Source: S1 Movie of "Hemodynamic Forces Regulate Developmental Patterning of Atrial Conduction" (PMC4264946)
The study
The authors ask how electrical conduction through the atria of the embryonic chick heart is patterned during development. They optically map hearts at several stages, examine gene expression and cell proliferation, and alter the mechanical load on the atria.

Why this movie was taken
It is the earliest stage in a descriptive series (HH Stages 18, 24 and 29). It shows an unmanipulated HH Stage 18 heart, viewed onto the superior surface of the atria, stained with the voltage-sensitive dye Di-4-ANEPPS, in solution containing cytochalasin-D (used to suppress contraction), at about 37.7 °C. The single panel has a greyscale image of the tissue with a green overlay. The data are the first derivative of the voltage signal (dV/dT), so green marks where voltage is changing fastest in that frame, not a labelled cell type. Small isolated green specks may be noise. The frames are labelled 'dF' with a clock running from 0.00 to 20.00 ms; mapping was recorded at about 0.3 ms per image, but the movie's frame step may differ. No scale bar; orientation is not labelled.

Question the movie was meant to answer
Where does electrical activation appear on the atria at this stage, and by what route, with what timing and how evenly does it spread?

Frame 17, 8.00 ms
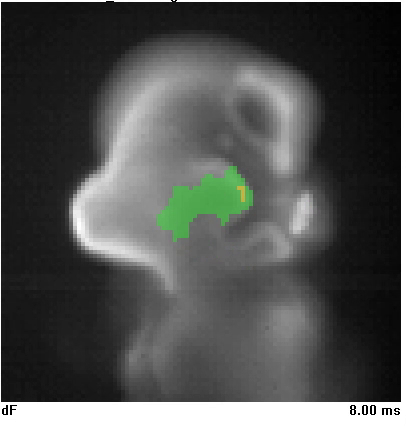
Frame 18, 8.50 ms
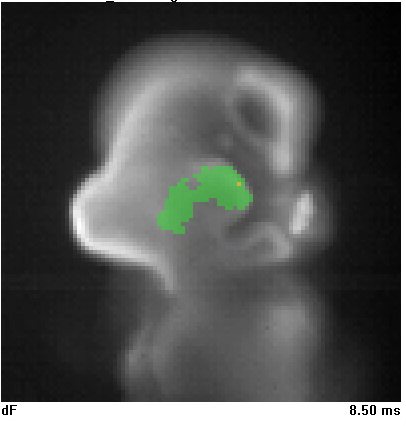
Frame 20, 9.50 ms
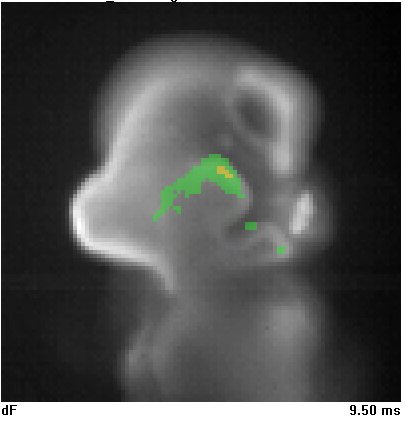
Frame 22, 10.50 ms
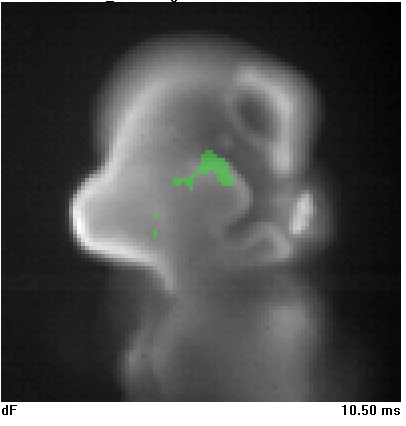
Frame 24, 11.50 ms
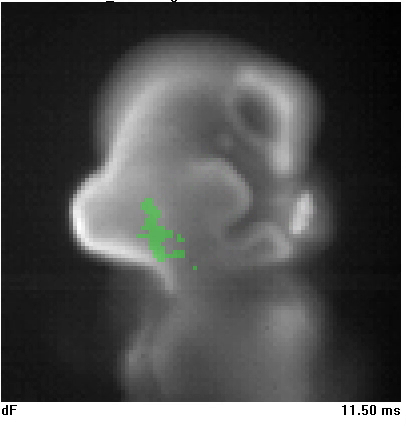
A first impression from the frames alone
A border strip shows steep dV/dT in two separate phases within one beat. Seen: part of the strip covered by the first wave (about 7-10 ms) falls silent, then is covered again from about 11.00 ms as the broad-lobe band forms; the repeat is typically about 2.5 ms later and looks longer near the lower limb. Known: a depolarized myocyte cannot fire a second full upstroke so soon, while delayed downstream firing across weak coupling gives notched, two-component upstrokes. Inference: either the cells have a foot driven by the central lobe and a second component when the broad lobe fires, or one pixel collects light from two overlapping wall layers (such as front and back wall or early septal tissue) that activate at different times. The first would be cellular evidence for a weakly coupled border; the second would reveal two activation routes.

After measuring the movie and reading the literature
Two-phase signal at the embryonic atrial border
In one movie of a very young chick heart, 23 camera pixels on the border between the right and left sides of the atrium light up twice in one beat, about 4 ms apart, probably because each pixel collects light from tissue that fires at two different times around a conduction delay the authors already described.

The cause of this signal is untested: raw traces, optical sectioning or a microelectrode are needed, and the movie holds only a thresholded derivative from one beat of one Stage 18 heart.

The observation itself holds. At the border between right and left atrium, 23 of 236 active pixels are on, silent for at least 1.5 ms, then on again, against 16 of 820 elsewhere; with gaps of at least 2.5 ms it is 22 against 3. This survives eight threshold and grid settings. The phases start about 4 ms apart. Only 11 of 23 pixels have two or more frames in both phases, and just 1 of 7 in the lower cluster, so the lower limb is weak and its claimed longer interval is not established.

The setting is known. Activation jumps 3.9 ms across about one pixel, against 0.20-0.25 ms per pixel nearby, and the paper reports a delay along the forming septum in 9 of 11 hearts. A pixel straddling such a step should report both sides. A simulated step with 1-2 pixels of blur and a low threshold gives 1-2 doubled pixels per row (observed mean 1.35), but almost none at a higher threshold. Phase 2 also fades toward the right.

One measurement went against pure mixing. The pooled centre of phase 2 appeared not to move, but splitting the strip gave +0.148 ms/px in the upper ten rows, against the first wave, and -0.118 ms/px in the lower five. I therefore lower mixing to 45%.

A layer or late returning wave gets 33%. In S2 (Stage 24) a weak late strip at the same border moves opposite to the first wave (+0.105 ms/px, 112 pixels, 21 rows) and is separated from the left front by silent columns in 18 of 18 rows showing it at frame 37. That supports separate tissue, perhaps the septum. Against this, the strip appears only at the lowest overlay level, S2 has no step delay, and the left-atrial arc shows a similar lag, so a slow late hump is possible. S3 shows no repeat, but its border may be out of view. A two-step upstroke in weakly coupled cells (17%) cannot be told from mixing.

The paper's isochrone maps give one time per pixel, so they cannot show two phases. The nearest paper opened, PMC10154624, describes multiple upstrokes in single pixels at AV-node and Purkinje step delays. What remains new is the atrial-border case and the weak backward strip: a caution for single-time maps and a modest lead.

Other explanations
(a) Two layers (forming septum or rear wall) or a late wave running back, about 33%. FOR: S1's upper strip drifts rightward, against the first wave (+0.148 ms/px). S2's strip does too (phase 2 +0.105, CI 0.065-0.144; phase 1 -0.103; 112 px, 21 rows), and is isolated from the left front by >=5 silent columns in 17 of 17 rows with strip at frame 36 and 18 of 18 at frame 37, so simple scatter from that front is unlikely. A backward hook also occurs at S2's free left edge (+0.055). AGAINST: S1's lower cluster drifts the other way; S1's phase 2 is contiguous with left-lobe firing; in S1 cols 37-38 some late windows merge with the slow crossing, which biases them early; S2's strip is low level, only 8 of 18 rows are isolated at frame 34, and a slow late hump is possible because the left-atrial arc has a similar lag (3.9 versus 3.6 ms). Depth is untested. (b) True two-step upstroke in weakly coupled cells, about 17%. FOR: step delay; low Cx40 beside the septum. AGAINST: nothing specific; it is simply indistinguishable from mixing here. (c) Threshold flicker or compression, about 5%: gap clustering speaks against it, although 12 of 23 pixels have a phase lasting one frame. (d) Full refiring: implausible at 4 ms on established refractoriness.

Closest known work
PMC10154624 (Choi, Ziv, Salama 2023; passages opened) is nearest: in rabbit AV node and Purkinje regions, single pixels show two or three dF/dt upstrokes, read as summed layers with a step delay; doublets mark Purkinje-ventricular junctions (3.4 and 7.8 ms). Same kind of signal; different tissue and stage. PMC4264946 (source, opened): same delay line, no two phases. PMC6798176 (passages opened): optical upstrokes average a scattered tissue volume; no dual peaks at an atrial border. PMC9901579 (passages opened): software testing for multiple activation components. PMC4886689 (passages opened): electrotonic activation of scar. PMC13314122 and PMC4164003: search hits only. Left as new: the two-phase signal at the embryonic atrial border, and S2's weak backward-moving strip.

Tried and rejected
Flicker as sole cause (gap lengths and 8 threshold/grid settings). My own pooled flat-centre result as proof of mixing: withdrawn, since it averages opposite slopes in two parts of the strip. Scatter from the left front as the source of S2's strip: unlikely given the silent columns. Reading amplitude from S1: only two overlay levels. S3 as negative control: weak, border may be out of view. 'Longer near the lower limb': not established (n=7 versus 16). Searches found no published two-phase signal at the embryonic atrial septum.

